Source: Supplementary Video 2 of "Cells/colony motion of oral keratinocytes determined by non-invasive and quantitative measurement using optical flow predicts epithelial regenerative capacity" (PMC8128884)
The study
The authors grow primary human oral mucosa keratinocytes as a flat layer, film them without labels, and use an optical flow algorithm to calculate a motion speed. They test whether this can serve as a non-invasive quality check before the cells are used to make a tissue-engineered graft.

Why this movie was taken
It is one of four metabolic challenge conditions, to be compared with standard culture. First-passage cells were grown in complete EpiLife medium to about 50% confluency, then switched to medium diluted 1:20 with D-PBS ("20×PBS", low nutrition); filming took place 4 h after the switch. Single full-field phase-contrast view, 4× objective, no fluorescent marker. The blue marks are taken to be the displacement vectors calculated by optical flow between consecutive images, drawn over the cells. Images were taken every 8 min for 4 h (31 images; this file has 30 frames). No clock is printed. Scale bar 100 µm.

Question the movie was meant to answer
How much do the cells and colonies move, and what do they look like, over 4 h in this diluted medium?

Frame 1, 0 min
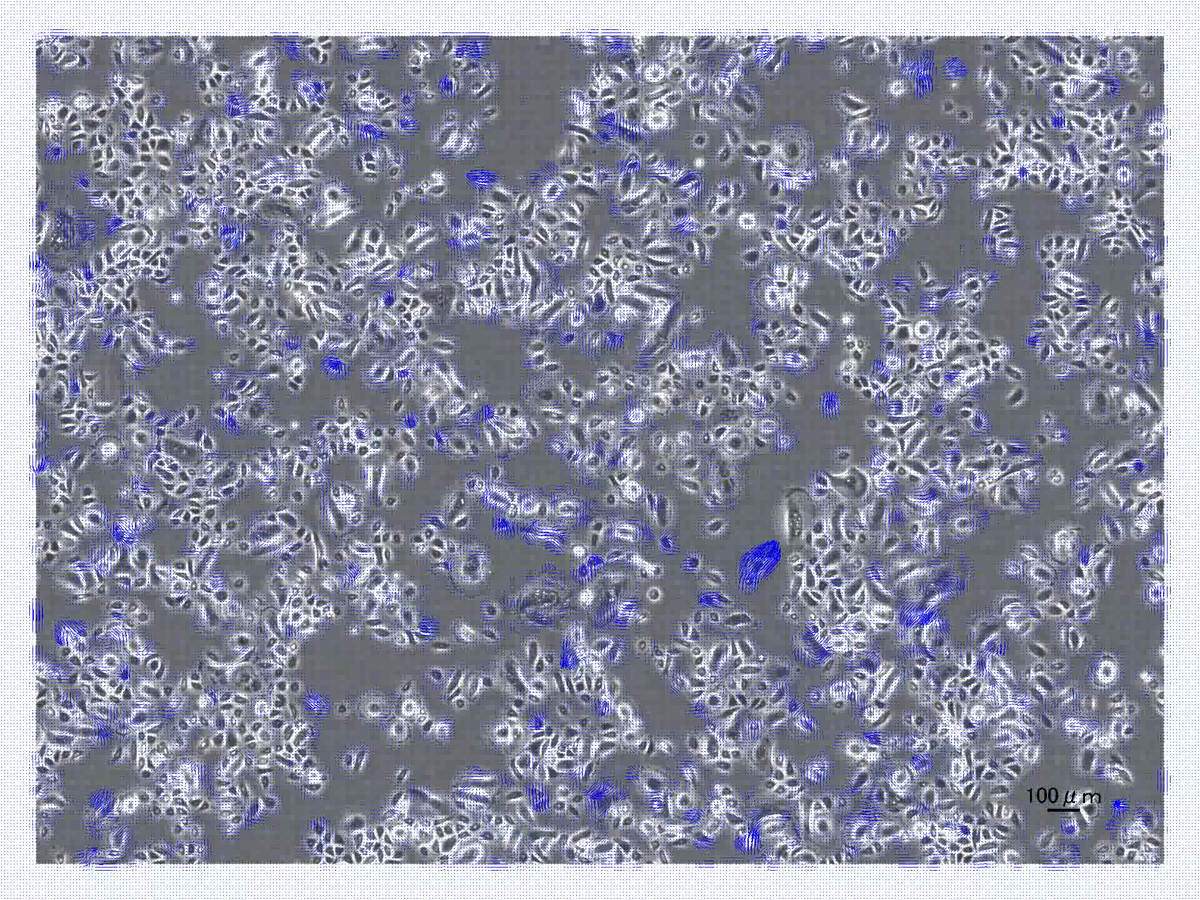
Primary oral mucosa keratinocytes, the epithelial cells intended for the graft, grow here as a subconfluent flat layer. In other work, such cells crawl by pushing out actin-rich lamellipodia, gripping the matrix through integrins and pulling the rear forward with actomyosin. EGF-type signals drive this and cellular ATP pays for it, while cell–cell contacts temper how freely neighbours move. Diluting the medium about twentyfold in buffered saline should cut glucose, amino acids and growth factors together, so the experiment asks how much crawling persists on stored fuel and remaining signals. Any calcium in the saline could also alter adhesion, so a change need not be purely metabolic.

Four hours into this challenge, the population remains largely attached and is still motile, but unevenly so. Small polygonal or spindle-shaped cells form loose, irregular colonies separated by bare substrate, with some larger, flatter cells, probably more differentiated, among them. Displacement vectors are short over many colony cells but dense and long over scattered individuals, most strikingly a lone cell in an open gap, which suggests that free space favours movement. Scattered rounded, phase-bright cells could be dividing, weakly attached or dying; one frame cannot separate these, nor show whether motility has already fallen.

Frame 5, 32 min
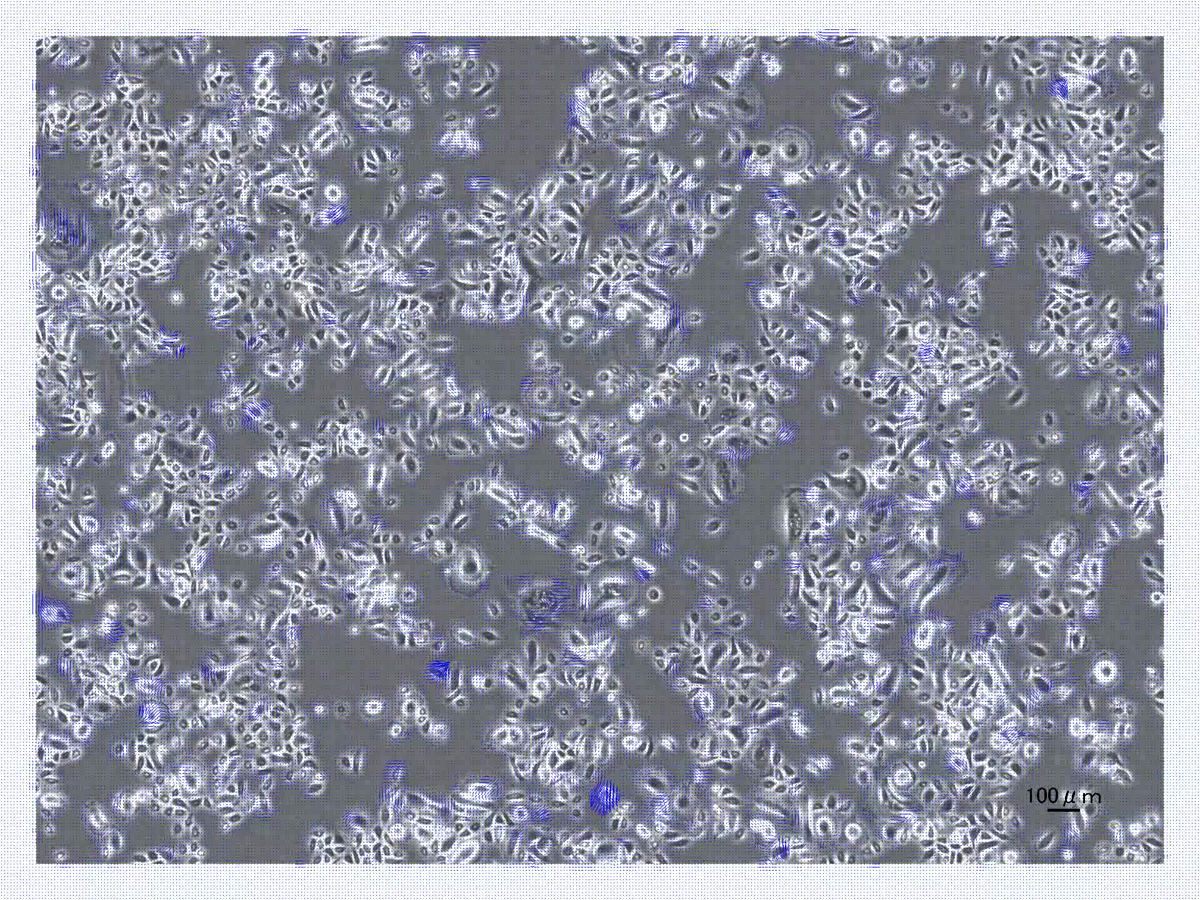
The keratinocytes are moving less between images than at the start, while most stay attached and keep their places. Colony outlines and bare gaps are largely unchanged, and the vectors have thinned across most colonies, with the clearest drop between 8 and 16 min. Successive images also become more alike, and the share of the field shifting faster than about 50 µm/h falls from roughly a sixth to a twentieth, so rescaled vectors cannot explain it. Reduced growth-factor signalling or a tighter energy budget could be slowing lamellipodial turnover; in other work, oral keratinocytes kept without EGF move at a continuously low speed (PMC10392064). Settling after the dish was moved could do the same, and bare substrate also looks less stable in the first images, so part of the fall is probably not cellular.

What remains is local. Dense vectors appear over one or two cells and usually fade within an image or two, so these are probably brief rounding, re-spreading or passing loose cells rather than sustained crawling. A large, granular, flat cell near the left edge stays active, perhaps through ruffling or granule movement.

The lone cell in the gap no longer supports my idea that free space favours movement: its burst has largely ended by 8 min, leaving small bodies that hardly shift, and other isolated cells also stay put.

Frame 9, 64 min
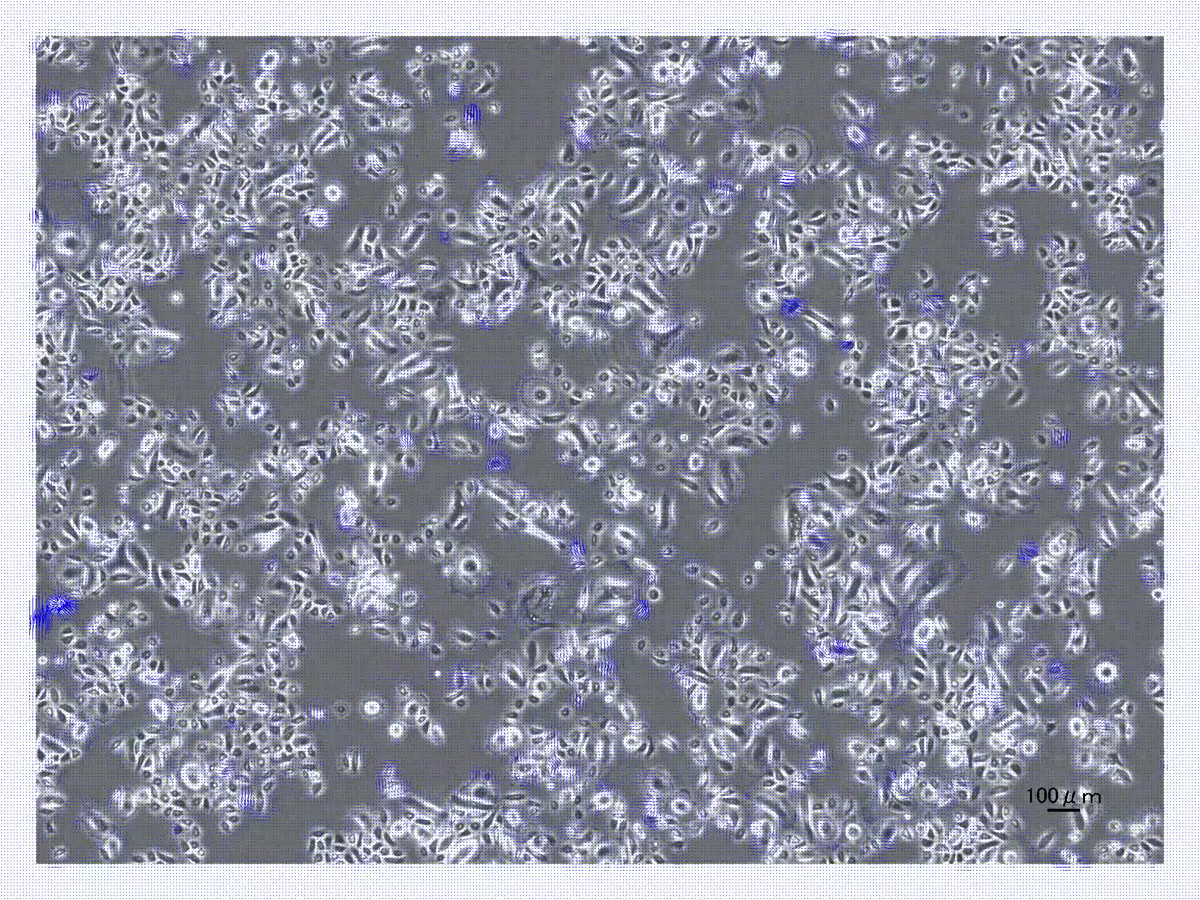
The keratinocytes remain attached and most barely relocate: colony borders and bare gaps broadly keep their shape, and small cells isolated in the central gap hold their positions to within a few micrometres for 32 min. With open substrate beside them, crowding alone cannot explain this. Weak growth-factor signalling or limited fuel probably leaves too little coordinated protrusion and rear retraction for net crawling, though firm adhesion could also hold cells in place.

Activity instead shifts from cell to cell. The two strongest bursts at 32 min are gone by 40 min and differ in kind: one small oval cell has shrunk to a tiny bright dot, fitting abrupt retraction or death, while a rounded cell in the lower colony has slid tens of micrometres. At the left margin, a bright rounded cell shifts back and forth through 64 min, probably loosely attached, although the image boundary makes flow there less reliable.

The large flat cells diverge. The central granular cell loses most of its vectors after 48 min while remaining spread, suggesting less ruffling or granule movement. The one near the left edge changes form: from 40 min its granules fade from view, and by 56–64 min a bright halo surrounds a dark centre, as if the cell had drawn up into a dome, unless a rounded loose cell now lies over it. I see no wave of rounding or loss.

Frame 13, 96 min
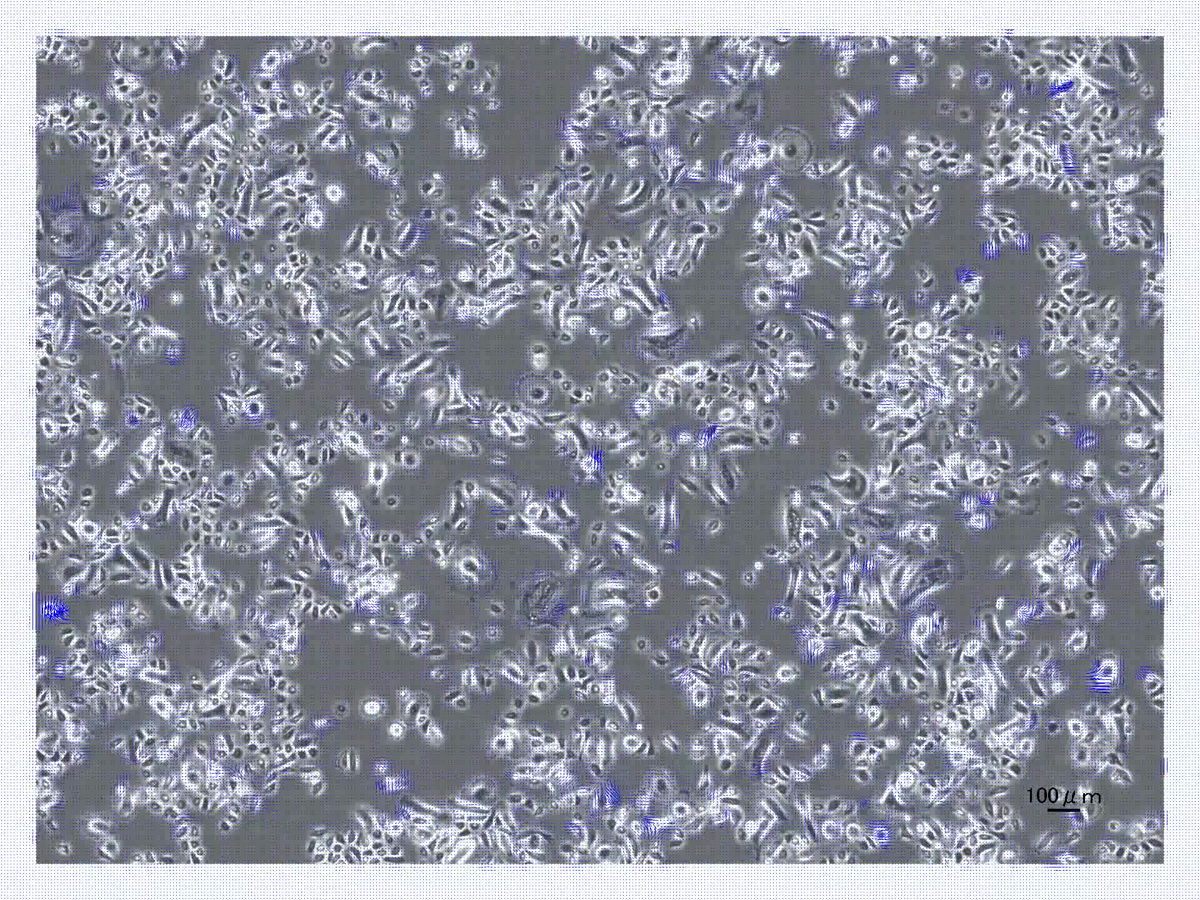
The keratinocytes are still changing shape locally but gaining little ground. Colony borders and gaps broadly persist, and most small cells beside open substrate hold their places for another 32 min, so motility is limited mainly in net displacement. Some protrusion and contraction probably continue without the sustained polarity most cells would need for crawling. Reduced growth-factor input could explain this, but strong adhesion remains possible.

Bursts stay brief and unsynchronised. One in a right-hand colony at 72 min is gone by 80 min. Another at 80 min marks a spindle-shaped cell beside the central granular cell, which by 88 min is only a small round bright body: it has abruptly retracted its ends, or partly detached. Near the right edge, a compact, phase-bright cell with a small bulge at its side carries vectors by 96 min, perhaps re-spreading, although early division or blebbing could look similar. The left-margin cell is still shifting.

The large flat cell near the left edge stays ringed by a bright halo until 80 min, carries vectors at 88 min, and by 96 min lies flat and broad again with a few granules in view. Re-spreading from a dome fits, so its form is reversible; a loose cell moving off it is the alternative. I see no widespread rounding or detachment.

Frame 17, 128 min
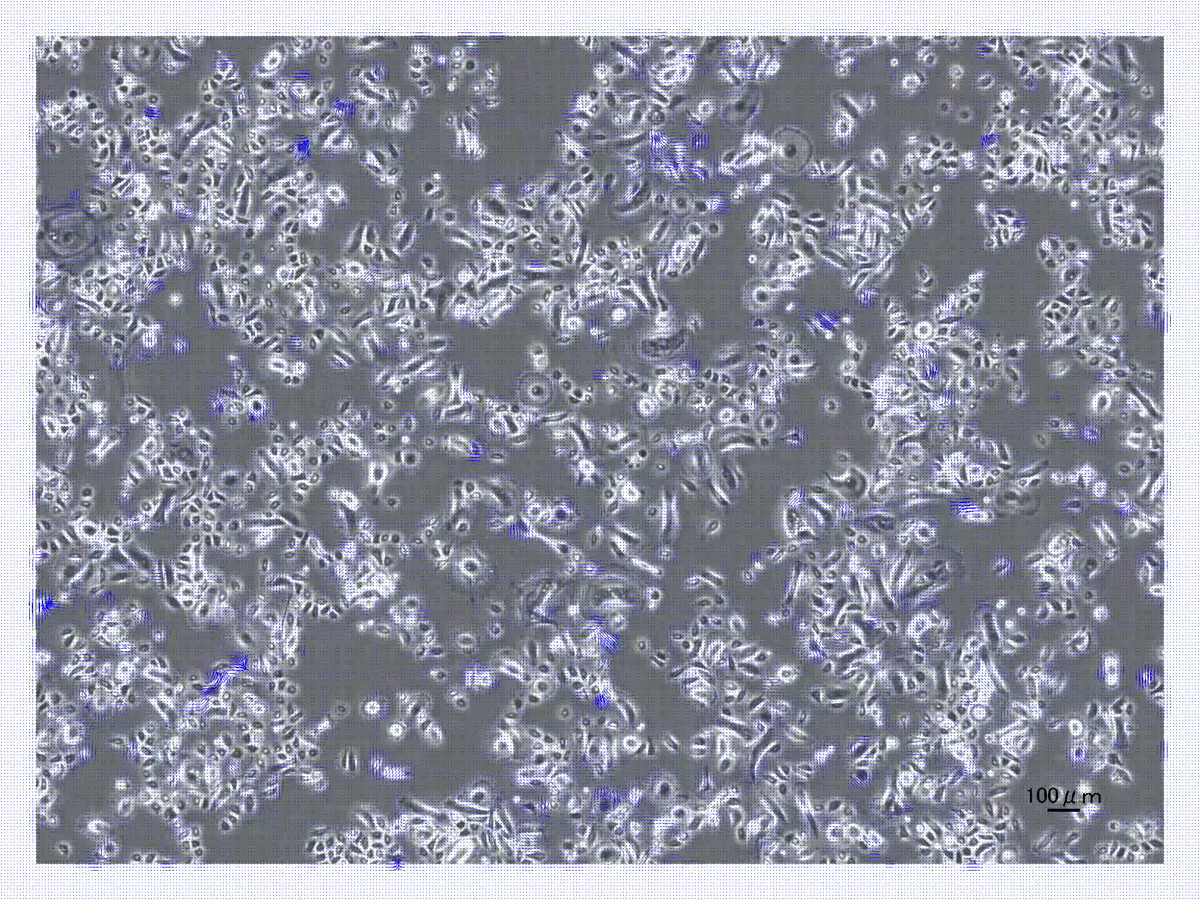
Most keratinocytes still spend their movement on local shape change rather than travel, but one is now clearly crawling. An elongated bright cell has left the lower colony and advances broadside into the lower-left gap, about 30 µm in the last 32 min and some 55 µm since 64 min, with a small rounded body at one end. Human keratinocytes elsewhere migrate persistently with a broad front and a broad contracting rear (PMC10881163), so this fits real polarised motility. Other small cells beside open substrate hold position through a second hour.

The strongest burst, in the central-right colony at 104 min, removes a large bright oval cell: it stood there from 64 to 104 min and is absent at 112 min, leaving a smaller, duller body, so detachment is likely. A small cell in a right-hand gap flares at 120 min and weakens by 128 min. Two phase-bright cells at a right-hand colony edge draw into one elongated bright body that carries vectors at 128 min; division is not excluded. The bright cell near the right edge is narrow again. The left-margin signal lapses at 104 min, then returns over a bright body at the border.

The central granular cell is densely active at 112 min, and a bright ridge crosses it from 120 min, suggesting that its flat body is folding or drawing up. No general rounding suggests widespread death.

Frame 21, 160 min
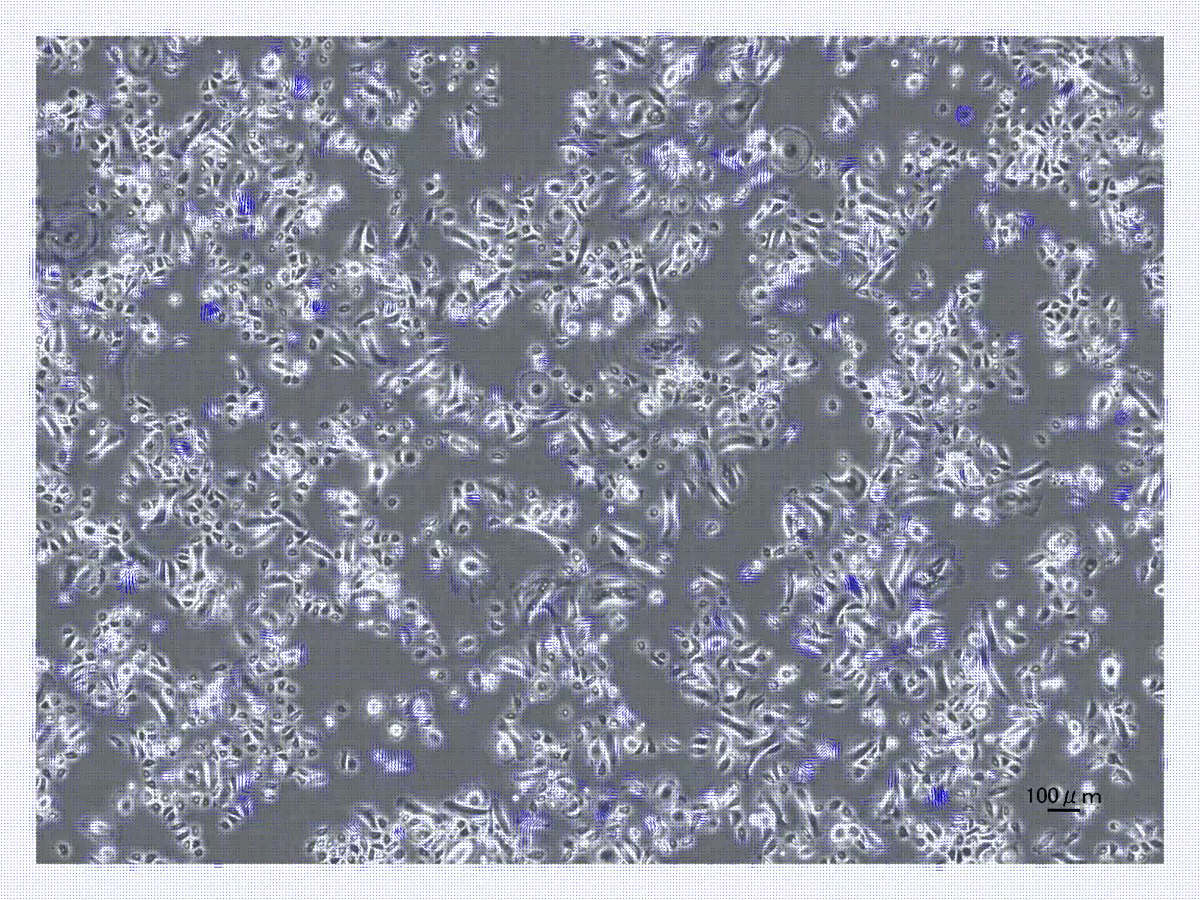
The keratinocytes still hold their ground as a population: most colony borders and gaps, and the paired bright round cells in the lower-left gap, barely shift, so adhesion continues to outlast net crawling. The elongated bright cell beneath that pair keeps crawling toward it, another 20 µm or so, broadside and with vectors throughout.

A much faster body crosses the lower-left colony. The bright rounded cell last seen at the left margin at 128 min is gone from there at 136 min, and the strongest activity then lies over bright bodies farther inside the colony, moving on irregularly to 160 min. If this is one cell, it covers more than 200 µm in half an hour, mostly in the first 8 min, faster than keratinocytes usually crawl, so a loosely attached cell sliding over its neighbours fits best; different cells firing in turn is less likely.

Nearby, an elongated bright cell becomes rounder by 144–152 min, then looks dimmer and less compact at 160 min; retraction and re-spreading or division could explain this. The central granular cell flares at 144 min, and by 160 min a bright arc edges its shrunken granular body: it is retracting one side rather than merely ruffling. The round body beside it, once a spindle, lengthens again from 144 min, so its earlier rounding was reversible. No general rounding follows.

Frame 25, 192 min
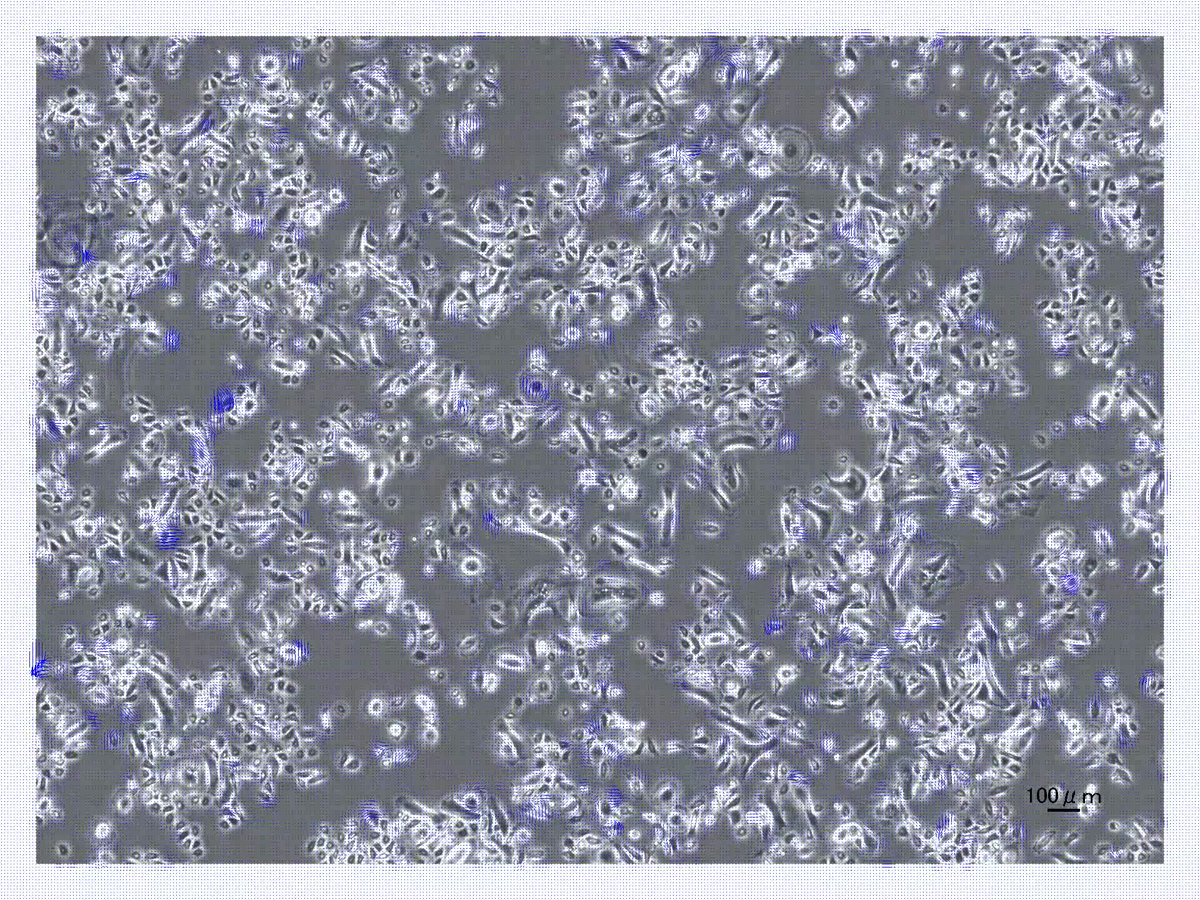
Most keratinocytes remain anchored and go nowhere, but the culture has not lost directed movement altogether. In the left-hand colony, one cell carries vectors in every image, shifts some tens of micrometres toward the neighbouring gap, and lengthens along the colony margin by 184–192 min. The elongated cell in the lower-left gap also continues its slow advance toward the paired round cells. Both are more gradual and persistent than the brief bursts, so they probably reflect real protrusion and contraction on stored fuel or residual signals. Lack of sustained polarity is therefore true only of most cells.

The compact, bright cell near the right edge, which changed shape earlier, flares at 184 min; at 192 min its large ring is gone and a smaller, dimmer round body lies about 30 µm away. Either the cell shrank and shifted abruptly, or it detached and exposed a small neighbour that was already at its edge. Its strong flow therefore need not mean crawling.

Two other strong bursts at 168 min fade by 176 min. One, in an upper colony, accompanies a stretched cell drawing in to a compact bright body. The other ends the run of the loose cell from the left margin: a bright body lies at the far side of the small gap at 176 min and has gone by 184 min, as expected of a cell barely attached. I see no widespread loss.

